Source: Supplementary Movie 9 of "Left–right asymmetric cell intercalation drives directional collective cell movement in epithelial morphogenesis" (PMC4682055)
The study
The authors film the epithelium around the male genitalia in Drosophila pupae, at stages around genitalia rotation, and study how its cells behave. The A8 segment forms a ring around the genitalia (A9) and is itself surrounded by the A7 epidermis. The anterior-posterior (AP) axis of A8 therefore runs radially.

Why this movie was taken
To follow individual cells of the anterior part of A8 (A8a), on the ventral side, and compare their velocity at right angles to the AP axis with the orientation of cell boundaries over time. Single panel, unperturbed Nrg::GFP male; Nrg::GFP (white) labels cell boundaries. Coloured, numbered dots were added to mark tracked cells; the colours only tell cells apart. Ventral is up. Confocal, 20x objective, apparently projections; one image every 5 min, printed clock (h:min:s) 00:00:00 to 07:25:00. Pupal age at the first frame is not given. Scale bar 50 µm.

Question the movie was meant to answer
Do the marked cells change position, when, in which direction and how fast, and how do cell shapes and boundary orientations look over the same period?

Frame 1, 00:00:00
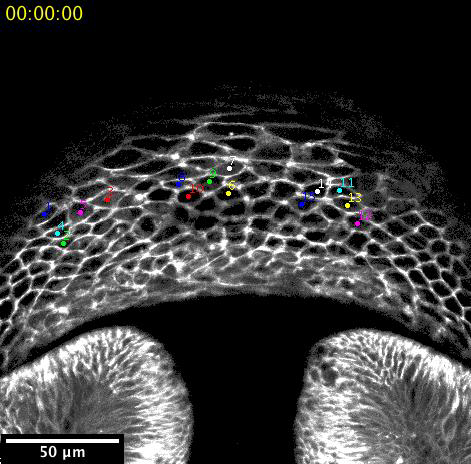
The A8 epithelium is a continuous sheet bent into a ring, joining the surrounding A7 epidermis to the genitalia it encloses. From other work, the fly's male genitalia turn through a full 360° clockwise circle in the pupa, looping the sperm duct around the gut, and the A8 cells move around the ring with them. The sheet has to shift without tearing, so its cells must slide, change shape or swap neighbours while their junctions hold. The test here is whether anterior A8 cells travel around the ring, at right angles to the AP axis, and whether slanted boundaries accompany that movement. Neuroglian, a septate-junction adhesion protein, outlines each cell.

At this moment the ventral sheet is intact and closely packed. The outermost cells, probably A7, are large and stretched around the circumference; farther in, the cells are smaller and more polygonal, crowding toward the inner rim. The tall, columnar epithelium of two genital lobes lies inside, nearly symmetric about the midline, so rotation has perhaps barely begun, though one frame cannot establish this. The fifteen marked cells form three compact groups, two on the flanks and one near the ventral midline, giving a baseline for both displacement and neighbour exchange. Many boundaries slant obliquely, but the ring's curvature prevents judging a consistent handedness by eye.

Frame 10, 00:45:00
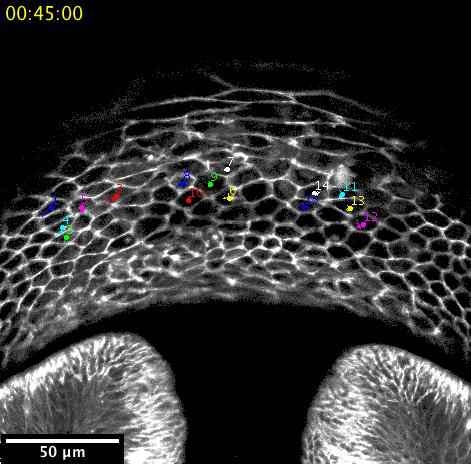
The anterior A8 cells have barely begun to travel around the ring, if at all. Over 45 minutes most marked cells shift only about 1–4 µm, less than a cell length. The directions are suggestive: on one flank cells 1–5 climb toward the ventral midline, while on the other cells 11–13 and 15 edge away from it, as early clockwise circulation would do. The midline group, though, shows little net circumferential motion (only cell 8 gains about 2–3 µm) and drifts mainly inward, so slight tissue tilt or drift could account for part of this.

Each group stays together, so the sheet is deforming gently rather than flowing, with no clear neighbour exchange among marked cells. Stretched cells beyond them, probably A7, have come into view, through radial spreading or a change in the surface imaged. The genital lobes separate slightly and sink unequally: the one on the leading flank drops about 7–8 µm, the other only about 3 µm, as the first degrees of clockwise rotation would look, though uneven retraction would do the same. Rounded cells appear transiently within one lobe's columnar epithelium, probably in mitosis, suggesting that the genitalia are still growing.

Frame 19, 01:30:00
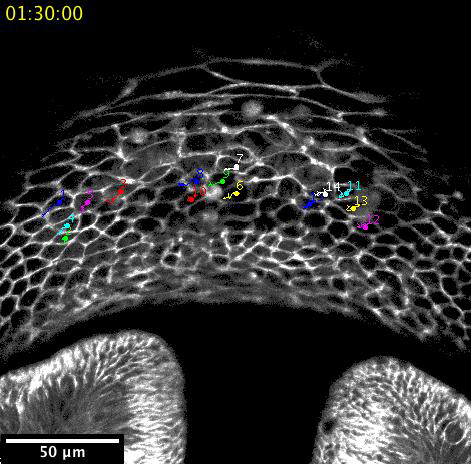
The anterior A8 sheet has now begun to travel clockwise around the ring. The midline group, which had held back, joins in: cells 7, 8 and 9 advance about 4–6 µm toward the flank carrying 11–15, while cell 1 climbs toward the midline. Much of this gain comes by about 01:10, so progress is uneven rather than steady. The shared direction weakens my earlier suggestion of tilt or drift.

The movement is also sheared. Cell 8 gains about 5 µm on cell 10, which lies just inside it and hardly moves, and cell 2 is similarly static. Neighbouring rows are therefore probably sliding past each other through small junction changes while the sheet stays closed, though no completed neighbour exchange can be read here.

One genital lobe drops back while the other barely rises, hinting at the start of clockwise rotation, but uneven retraction would look similar. Boundaries on the trailing flank remain oblique, but curvature still obscures any common handedness.

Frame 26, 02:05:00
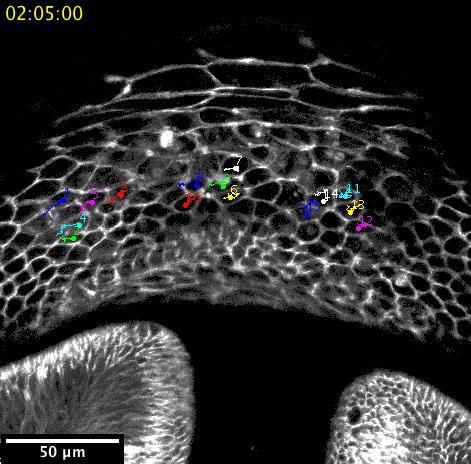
The genitalia are now turning clockwise while anterior A8 above them appears largely to stall. One lobe rises about 4 µm as the other sinks about 5 µm, and both shift sideways in the clockwise sense. That pattern favours rotation over the uneven retraction I allowed for earlier.

The marked cells do not follow as one body. On the trailing flank, inner cells 4 and 2 advance about 4–6 µm clockwise, so cell 2 is no longer static. Midline cells 7, 8 and 9 hold their place, and cells 6, 10 and 12 slip back 2–3 µm. The A7 epidermis outside, however, shifts about 6 µm counterclockwise near the midline over the same 35 minutes. Either the whole view is drifting or A7 itself is moving; in both cases anterior A8 gains several micrometres clockwise on A7, so the stall is partly apparent. Cell 15 sinks about 4–5 µm inward, with smaller inward shifts nearby.

A bright body crosses several cells counterclockwise in 25 minutes, far faster than A7 shifts and independently of cell outlines, while a smaller one passes inside cell 10. They are probably haemocytes, though mobile cell debris is possible.

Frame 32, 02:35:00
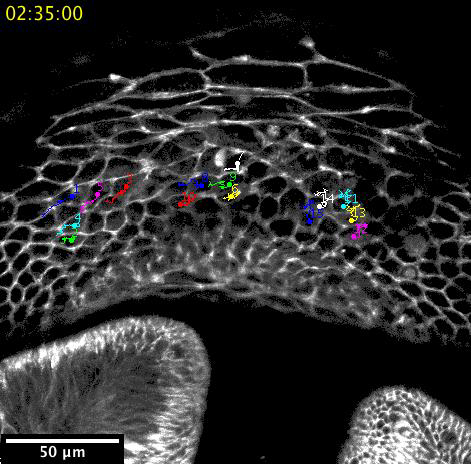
The genitalia keep turning clockwise at a steady pace, while anterior A8 begins to move again, but as a sheared sheet. The leading lobe sinks about 8 µm and both lobes shift about 5–7 µm sideways. Above them, cells 1, 3 and 5 climb about 4 µm toward the midline and outer midline cells 8 and 9 regain 2–3 µm clockwise. Their inner neighbours do the opposite: cells 4 and 10 slip back about 2 µm and cell 2 under 1 µm. A7 near the midline again shifts about 5 µm counterclockwise, so part of this slip may be drift of the view; the difference between outer and inner rows does not depend on it.

With the outer cells ahead of the inner ones, passive drag from the turning genitalia is hard to defend as the sole cause. Junction remodelling within anterior A8 is one possible contributor, though I can resolve no completed neighbour exchange. Cells 11–15 move 3–5 µm, mainly inward, so tissue tilt may contribute to the flanks' opposite shifts.

Several bright bodies gather near cell 7, probably haemocytes or cell fragments.

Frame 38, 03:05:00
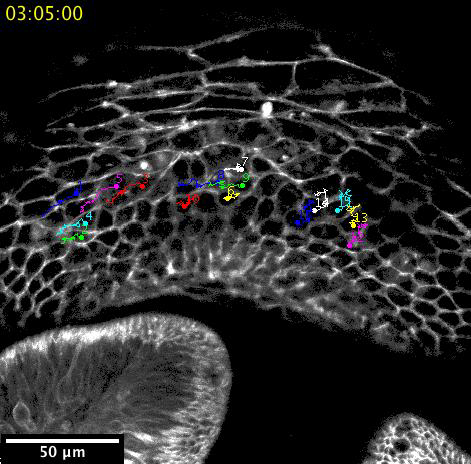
Anterior A8 now travels clockwise faster on its trailing flank and near the midline, but the ring still does not move as a unit. Cells 3 and 5 advance about 7–9 µm, mostly gradually, and cells 2 and 4 join them with 4–5 µm. Cell 1 lags, so its spacing from cell 5 widens from roughly 12 to 18 µm.

Neighbour exchange becomes visible here. Cell 8 starts beside inner cell 10, sharing a boundary with it, then slides about 7 µm clockwise onto the next inner cell; by about 02:55 a different outer cell sits against 10, and 8 and 10, now about 19 µm apart, no longer touch. Cell 9 likewise gains about 6 µm while cell 6 slips back 1–2 µm, taking 9 from level with 6 to well past it. The sheet therefore shears by remaking contacts, without opening a gap.

The leading flank opposes this: cell 15 shifts about 5 µm counterclockwise and 11, 12 and 14 about 1–3 µm. The 9–15 gap, measured sideways, shrinks from about 35 to 25 µm, and several cells between them look narrower, suggesting local compression, though tilt or drift could contribute, since A7 also shifts a few micrometres that way.

The genitalia keep turning clockwise, the leading lobe sinking about 12 µm. Boundaries inside the midline cells begin to lean clockwise outward.

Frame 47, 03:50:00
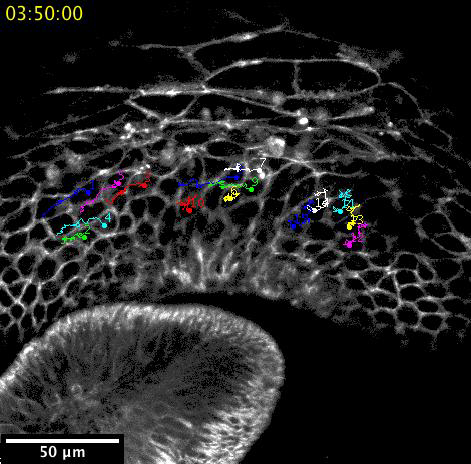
The genitalia turn clockwise faster, and anterior A8 follows patchily, with outer cells again leading inner ones. The remaining lobe's leading edge sweeps about 20–23 µm sideways, at roughly 0.3–0.4 µm/min to 03:30 and then nearly 0.7, as its partner leaves view.

Cells 7 and 4 each advance 8–9 µm, 4 gradually but 7 mostly in the last ten minutes, when 1 and 9 also gain. Cells 3 and 5 nearly stall, so the 1–5 gap closes to about 14 µm: its earlier widening was temporary. Cell 4, which lay radially outside cell 2, now leads it by some 9 µm. The two still touch, so their shared boundary has swung from circumferential toward radial.

Cells 11–15 barely travel, and the 9–15 gap shrinks to about 19 µm sideways. Cells there are now long and radially stretched, slanting clockwise outward: around the midline rows the boundaries leaning that way outweigh the opposite lean about three to one. Whether the slant drives the movement or results from it remains open.

In A7 a large, elongated cell narrows from about 7 µm to a bright line, probably a larval epidermal cell being lost. In other abdominal segments such cells are extruded and engulfed by haemocytes (PMC13615693).

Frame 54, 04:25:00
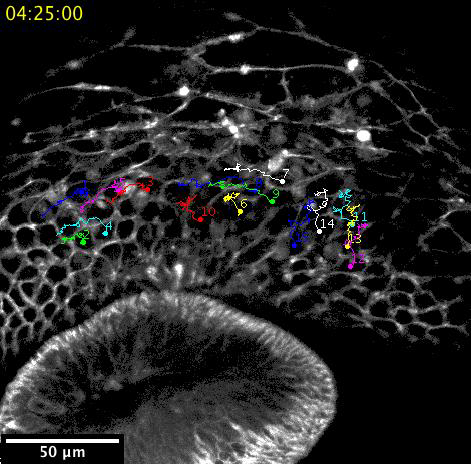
The midline cells of anterior A8 now carry most of the clockwise travel. Cells 7–9 gain about 9–11 µm, with 7 fastest in the last ten minutes. Inner cells 6 and 10, which had lagged or slipped back, now advance about 5 µm, so motion is reaching deeper rows. Behind them cells 2–4 stall and cell 1 slips back about 2.5 µm, so the 3–10 gap stretches sideways from about 20 to 24 µm.

Ahead, cells 12–15 sink 8–10 µm, partly along the ring's clockwise curve but largely inward; with inward drift at the midline too, tilt or contraction toward the genitalia may contribute. Cell 9 remains about 22 µm from 15, so my shrinking gap, essentially sideways, overstated the compression.

Inside the midline cells about two thirds of the boundaries now lean clockwise outward and only about an eighth the other way. The lobe sweeps clockwise at about 0.65–0.8 µm/min, so pure drag, which should pull inner ends ahead, fits this lean poorly.

The narrowing A7 cell shrinks to a bright spot about 4 µm wide by 04:15, with a faint rounded body beside it, and its neighbours meet across the site. This is probably a larval epidermal cell leaving the epithelium; the body may be a haemocyte.

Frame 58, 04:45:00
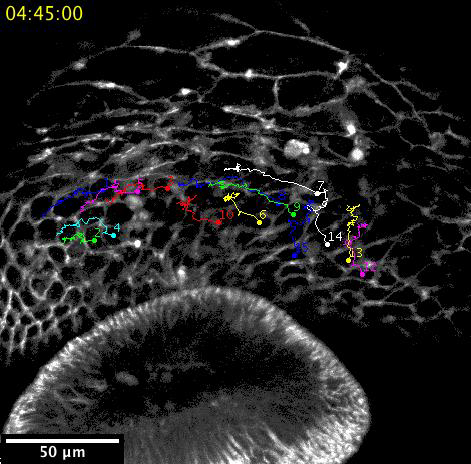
Anterior A8 now flows clockwise across the trailing flank and the midline, so the earlier patchy movement has become a broader sheared stream. Cells 1, 3 and 5 escape their stall and gain about 9–11 µm in 20 minutes. Cells 8 and 9 gain about 11 µm and inner cells 6 and 10 about 8–10 µm. Cell 7 leads with about 16 µm, matching the lobe's roughly 0.75 µm/min, while inner cells 2 and 4 manage only 4–5 µm.

The A7 cells outside shift only a few micrometres in mixed directions, so whole-tissue drift cannot explain the stream, and the two sheets must be shearing past each other. The 3–10 gap has stopped widening, as would happen once the cells behind catch up.

Cells 12–15 sink 5–7 µm inward, with 12 and 14 now also edging clockwise. Boundaries inside them remain long and slanted clockwise outward, so the slant persists during fast movement, consistent with ongoing junction remodelling, though I can resolve no neighbour exchange. Cell 11's track ends after 04:35; its fate is unclear.

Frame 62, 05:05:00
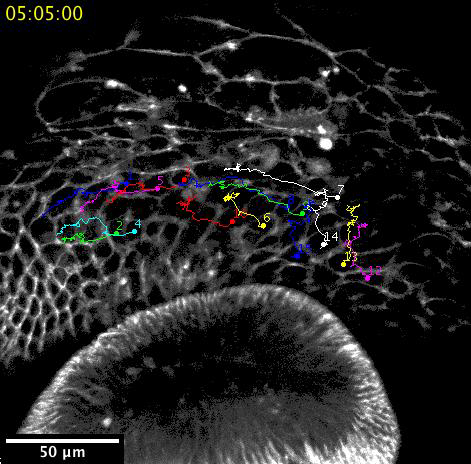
Clockwise flow now passes to anterior A8's trailing flank, where inner and outer rows finally travel together. Inner cells 2 and 4, the laggards before, gain about 9–10 µm, matching cells 1 and 5, so shear between these rows has eased. Around 0.5 µm/min, they trail the genital lobe, which sweeps steadily on at about 0.65.

The midline slows: cells 8 and 9 advance about 4 µm and cell 6 only 2, while 10 gains about 6, mostly late. The 6–10 gap closes from about 18 to 14 µm, suggesting local compression. Cell 7 still gains 9 µm and pulls away from 9, so the stream remains uneven.

Cells 13 and 14 slip 2–3 µm counterclockwise. Nearby A7 junctions shift that way too, so tilt or drift probably explains part of this and may mask some clockwise motion.

Inside cells 3 and 10, long boundaries still slant clockwise outward, while smaller radially elongated cells advance from the trailing flank. Junction remodelling remains plausible, but no exchange can be resolved.

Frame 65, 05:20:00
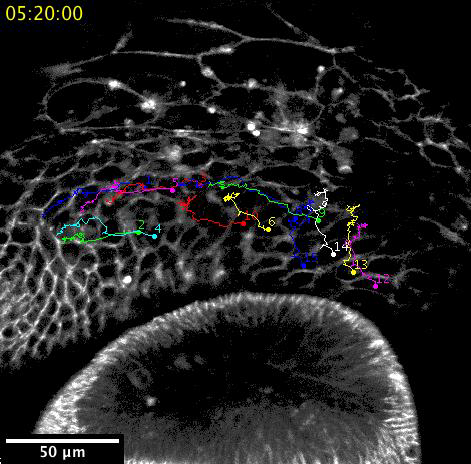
Anterior A8 now flows clockwise along the whole tracked arc, as the leading flank, until now mostly sinking inward, finally joins in. Cells 12–15 each advance about 5–6 µm down the ring's curve. This reverses the counterclockwise slip of 13 and 14, supporting my suspicion that drift was masking their motion.

On the trailing flank the shear changes sign: inner cells 2 and 4 gain 9–10 µm against 7–8 µm for outer cells 1 and 5. Cells 2 and 4 move about as fast as the lobe or slightly faster, so a pull from the turning genitalia or posterior A8 could now contribute there. Near the midline the outer row still leads: cell 9 advances 8 µm and cell 6 under 3, while 10 closes to about 11 µm behind 6, suggesting continued local compression.

Long boundaries among the small incoming cells slant mostly clockwise outward, by about four to one, and no neighbour exchange can be resolved. Cell 7's track ends without revealing its fate.

A7, which hardly joins the flow, is being rebuilt: a large cell with a frilled, Neuroglian-rich surface collapses within about 10 minutes into bright clumps, and small polygonal cells now fill the leading flank. This looks like larval cells giving way to adult epidermis, as in other abdominal segments (PMC13615693).

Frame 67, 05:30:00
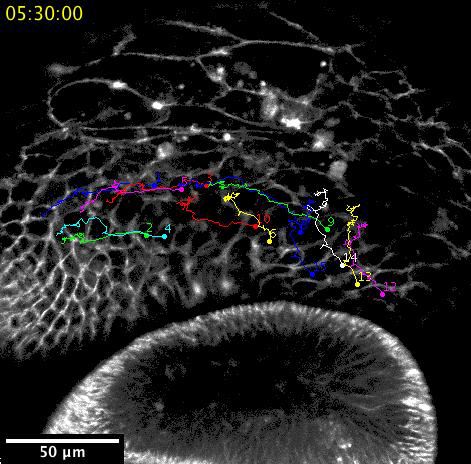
Anterior A8 keeps flowing clockwise along the whole tracked arc, with the leading flank now moving nearly as a block: cells 9 and 12–15 each shift about 5–6 µm down the ring's curve, and the 9–15 spacing holds near 21 µm. That is roughly 0.5–0.6 µm/min, behind the lobe's 0.7.

The trailing flank is less steady. Inner cells 2 and 4 advance about 3 µm in five minutes and then only about 1, while outer cell 5 keeps going. The faster inner row I noted last time was therefore not sustained, and any pull from the genitalia there is probably intermittent.

Cell 10 advances about 5 µm while cell 6 is displaced almost straight inward, leaving 10 about 9 µm away. Circumferential crowding may be pushing 6 out of line, an early step of intercalation, though general inward drift contributes and no junction exchange can be resolved. Long, clockwise-outward boundaries persist among the small incoming cells.

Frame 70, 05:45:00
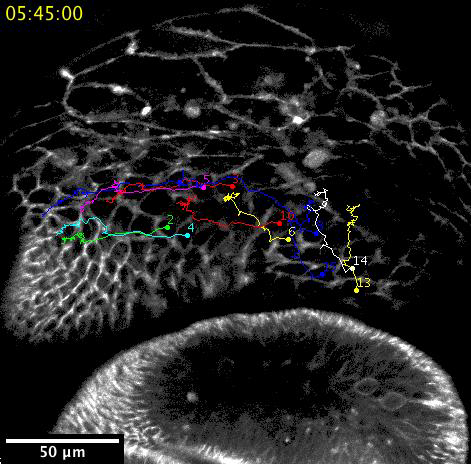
Anterior A8 speeds up, and its trailing flank and midline now flow clockwise almost as one sheet. Cells 1–5 and 10 each advance about 9–12 µm, at roughly 0.5–0.6 µm/min and then nearly 1 µm/min in the last five minutes. Outer and inner rows are closely matched, and an untracked cell inside 2 and 4 keeps pace, so shear across these rows is small. The genital lobe moves steadily at about 0.9 µm/min; A7 shows no matching shift, so its border with A8 must take much of the slip.

Cell 10 comes within about 2 µm of cell 6 circumferentially, lying outside it, before 6 moves ahead by about 5 µm. The crowding thus eases without a visible exchange, weakening my suggestion of early intercalation.

The leading flank no longer moves as a block: 14 and 15 travel about 5 µm, while 13 shifts 3 µm inward, partly because the ring curves out of view. Long boundaries still slant clockwise outward among the incoming small cells, even with little local shear.

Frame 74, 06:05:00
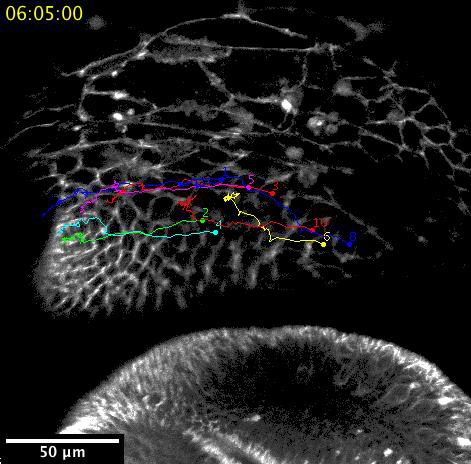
Anterior A8 keeps accelerating clockwise, and its outer row again runs ahead of the inner one. Cells 1, 3 and 5 advance about 18–20 µm in 20 minutes, against about 15 for cell 2 and 12 for cell 4, so the matched rows of the last note were temporary. Cell 5 rises from about 0.8 to 1.1 µm/min. Near the midline, cells 6, 8 and 10 each travel about 15 µm as a block, so the earlier crowding of 6 and 10 has not resumed.

A7 junctions mostly drift only 2–7 µm, some the same way, so drift contributes but much slip remains between the segments. A rounded cell in the genital epithelium, probably mitotic and apparently one cell throughout, sweeps clockwise at roughly 1.5 µm/min.

Long boundaries still slant clockwise outward among the small incoming cells, but nearer the midline the inner boundaries are almost radial, so the slant is not uniform. Junction remodelling remains inferred. Tracks 13–15 end as the leading flank fades from view.

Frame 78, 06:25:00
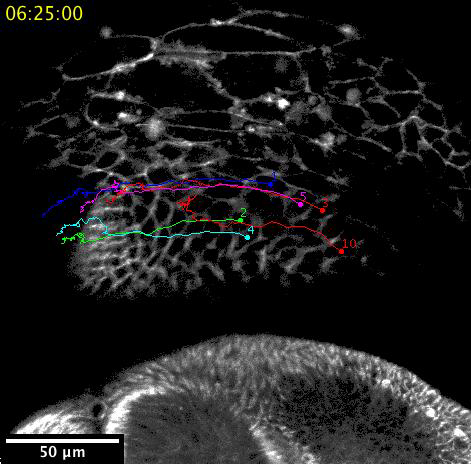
Anterior A8 keeps up its fast clockwise flow, and the split between outer and inner rows persists. Over 20 minutes outer cells 1, 3 and 5 travel about 21–24 µm, fairly evenly at 1.1–1.2 µm/min, whereas inner cells 2 and 4 cover about 17 and 14 µm. Cell 3 thus closes in on cell 10 from about 24 to 20 µm. Some of this difference is geometric, since outer cells sweep a longer arc even in a rigidly turning ring, a point my earlier shear readings neglected; the remainder probably reflects real sliding.

The genital lobe turns at about 1 µm/min, and another genital structure follows it into view. A7 junctions near the midline hardly move, so slip between the segments continues.

Long boundaries still slant clockwise outward among the small trailing cells, but inside cell 4 some lean the opposite way. Fast flow therefore does not require a uniform slant everywhere, and no neighbour exchange can be resolved. Tracks 6 and 8 have ended.

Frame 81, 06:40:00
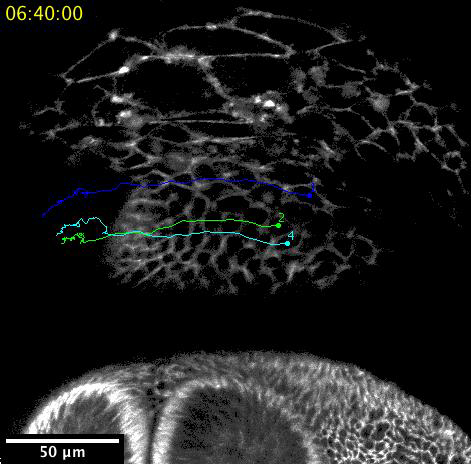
Anterior A8 still flows clockwise at its fastest pace, and the inner row has caught up. Over 15 minutes cells 1, 2 and 4 each travel about 17–18 µm, near 1 µm/min at first and roughly 1.5 µm/min in the last five minutes. A7 junctions barely shift in those final minutes, so drift does not explain the burst. The outer-inner split I reported therefore did not last.

The outer row itself is uneven: cell 5 pulls ahead of cell 1, their gap widening from about 16 to 20 µm before its track ends. That suggests local stretching or remodelled contacts between them.

The genital cleft sweeps clockwise at roughly 1.7 µm/min, again faster than A8. A round, Nrg-outlined profile beside it swells, then gives way to smaller ones: possibly a dividing cell, possibly a fluid space.

Small trailing cells keep long boundaries slanted clockwise outward, whereas cells farther along look more equilateral. They may relax as they advance, though surface curvature exaggerates the contrast.

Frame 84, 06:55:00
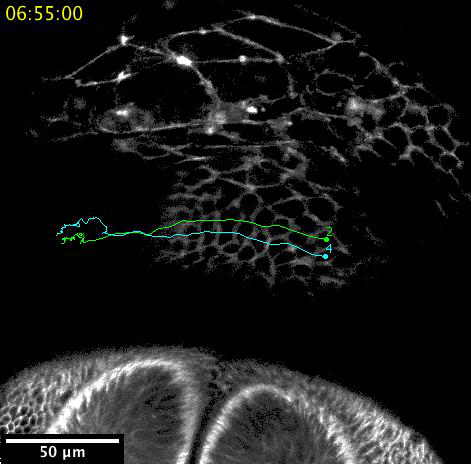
Anterior A8 holds its fast clockwise pace. Cells 2 and 4 travel about 22 and 18 µm in 15 minutes, fairly evenly, and cell 1 covers about 13 µm in 10 before its track ends. Cell 2 now matches the genital cleft's roughly 1.3–1.7 µm/min. Because A8 lies farther from the centre of rotation, equal linear speed still means it lags the genitalia in angle, which my earlier speed comparisons overlooked.

Cell 2 has erased cell 4's 4 µm lead. Cell 4 began outside cell 2 and now lies inside it, about 7 µm away and apparently still next to it, so the pair has turned about each other over hours rather than parted.

The small trailing cells have advanced with the sheet, and their long slanted boundaries have largely given way to rounder outlines. That supports relaxation, though changing surface tilt may contribute.

A7 junctions move only a few micrometres, mostly without a shared direction, but the tissue keeps losing large cells: one that had thinned to a sliver closes to a bright bead within these 15 minutes. The large cells are probably larval epidermis, and the rounded bodies among them may be haemocytes, which engulf such cells in other abdominal segments (PMC13615693).

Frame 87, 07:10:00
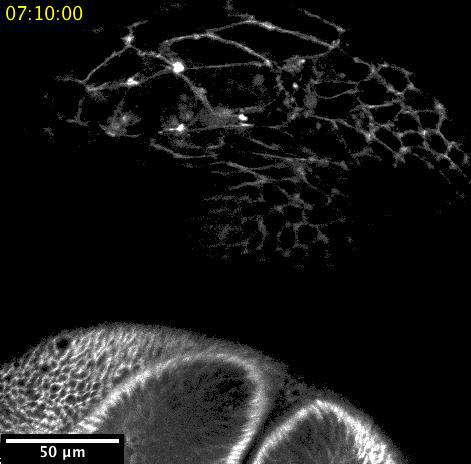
Anterior A8 is still flowing clockwise, though only cell 2 measures it directly, covering about 6–7 µm (roughly 1.3 µm/min) before its track ends after 07:00. Its full path spans about 120 µm: a tangled stretch about 10 µm wide, then one long, nearly straight run. The tissue thus went from hesitant shuffling to sustained circumferential transport. Untracked A8 outlines keep advancing but fade, probably as the sheet curves out of the imaged depth, so the shrinking patch is not evidence of cell loss.

The genitalia turn steadily, the cleft and following lobe sweeping roughly 1.6 µm/min, which brings more of their small-celled epithelium into view. A rounded profile there may be mitotic.

A7 vertices shift only about 2–5 µm, in mixed directions. Between them and the moving A8 cells, boundaries are now long and stretched around the circumference, as expected if this border absorbs the slip. The fading A8 cells look fairly rounded, so fast flow continues without an obvious slant, but no neighbour exchange can be resolved.

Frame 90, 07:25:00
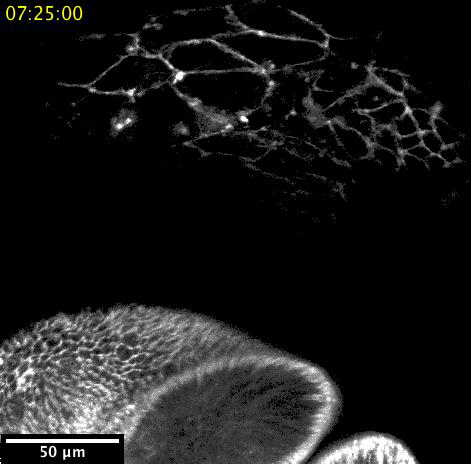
The genitalia are still turning clockwise as the movie ends, with no sign of stopping. The cleft sweeps about 26 µm in 15 minutes, roughly 1.8 µm/min, and the following lobe sinks out of view. More genital epithelium arrives behind, with a few larger rounded profiles that are probably mitotic cells.

Anterior A8 still moves the same way: one untracked junction near its outer edge advances perhaps 15–18 µm. The inner cells fade first and most of the patch is gone by 07:20, as a sheet curving out of depth would do; no tear or extrusion is visible in A8. A7 vertices shift only about 3–4 µm, largely inward, and stretched outlines persist along the A7–A8 border, where slip must be taken up.

Over the whole movie, A8a cells passed from hesitant shuffling to sustained clockwise flow. At the midline a consistent clockwise-outward slant was nearly absent until about 02:45, grew before the fast flow, peaked between about 04:10 and 05:20 and then weakened. With at least one neighbour loss seen between marked cells, that order fits junction remodelling helping to drive the flow, as other work proposes for right-oblique boundaries rich in myosin II (PMC5891590), though the slant could still be partly a consequence.

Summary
The A8 epithelium rings the genitalia and has to move around them without tearing while A7 outside stays nearly in place. Anterior A8 (A8a) began as a closed sheet of hesitant cells. In the first 45 minutes most tracked cells shifted only 1–4 µm, and the first clockwise advance, by 01:30, then seemed to stall, partly because A7 and perhaps the whole view shifted counterclockwise by about 5–6 µm near the midline in each of the next two intervals. The genitalia were clearly turning by 02:05, before A8a flowed steadily. Travel then spread unevenly: patchy by 03:05, strong at the midline by 04:25, broad across the midline and trailing flank by 04:45, and along the whole tracked arc by 05:20. Speed rose from about 0.5 µm/min near 05:00 to 1.1 by 06:05 and about 1.5 around 06:40. Rows slid past one another by remaking contacts: cells 8 and 10, in contact at first, were separated by about 02:55. No tear appeared in A8. Pull from the genitalia or posterior A8 may have helped. By 07:25 A8a had mostly left the imaged depth while the genitalia still turned.

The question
The movie answers partly. It is clear on movement: marked cells travel clockwise around the ring, at right angles to the AP axis. They stay near their starting points early (00:00–00:45), move patchily by 03:05, flow broadly by 05:05 and are fast at 06:25, when cells 1 and 3 lie roughly 95–100 µm from their starts.

On shape it is suggestive. At the midline, cells first lie stretched around the ring with almost no consistent slant (00:45–02:45). A clockwise-outward slant appears near 03:00, before fast flow there, and is strongest about 04:10–05:20, when boundaries leaning that way outnumber the opposite lean about four or more to one. It then weakens, and outlines look rounder by 06:55. On the flanks the angle depends on where the ring's centre is placed. Other work finds myosin II on such right-oblique boundaries and proposes that they drive intercalation (PMC5891590, PMC5516087). Timing here agrees but cannot prove cause.

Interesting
Cells 2 and 4 turn about each other: 4 starts outside 2, moves ahead of it by 03:50 while still touching it, and lies inside it by 06:25. Cells 8 and 10 instead part. Shear may therefore be relieved both by rotating and by losing contacts. I am fairly sure of both events, less of every junction step. Higher-resolution imaging of every junction, with myosin II labelled, would test it.

A7 cells barely follow the fast flow, and boundaries next to A8 become stretched around the circumference by 07:10. The A7–A8 border may be a specialised slip zone. The speed difference is clear; its mechanism and exact location are not. Segment markers, junction tracking and laser cuts along the border would show whether cells there exchange neighbours or only stretch.

A7 is also being rebuilt. At least three large cells narrow and close to bright spots or clumps, by about 04:15, 05:20 and 06:55, while small polygonal cells fill the leading flank. Bright bodies move independently of outlines nearby, one travelling counterclockwise by 02:05. This looks like larval epidermis being extruded and engulfed by haemocytes as adult cells spread, known from other abdominal segments (PMC13615693). I am fairly sure of the cell losses, only moderately of the haemocytes. A haemocyte marker with a caspase reporter, imaged in depth, would test it.

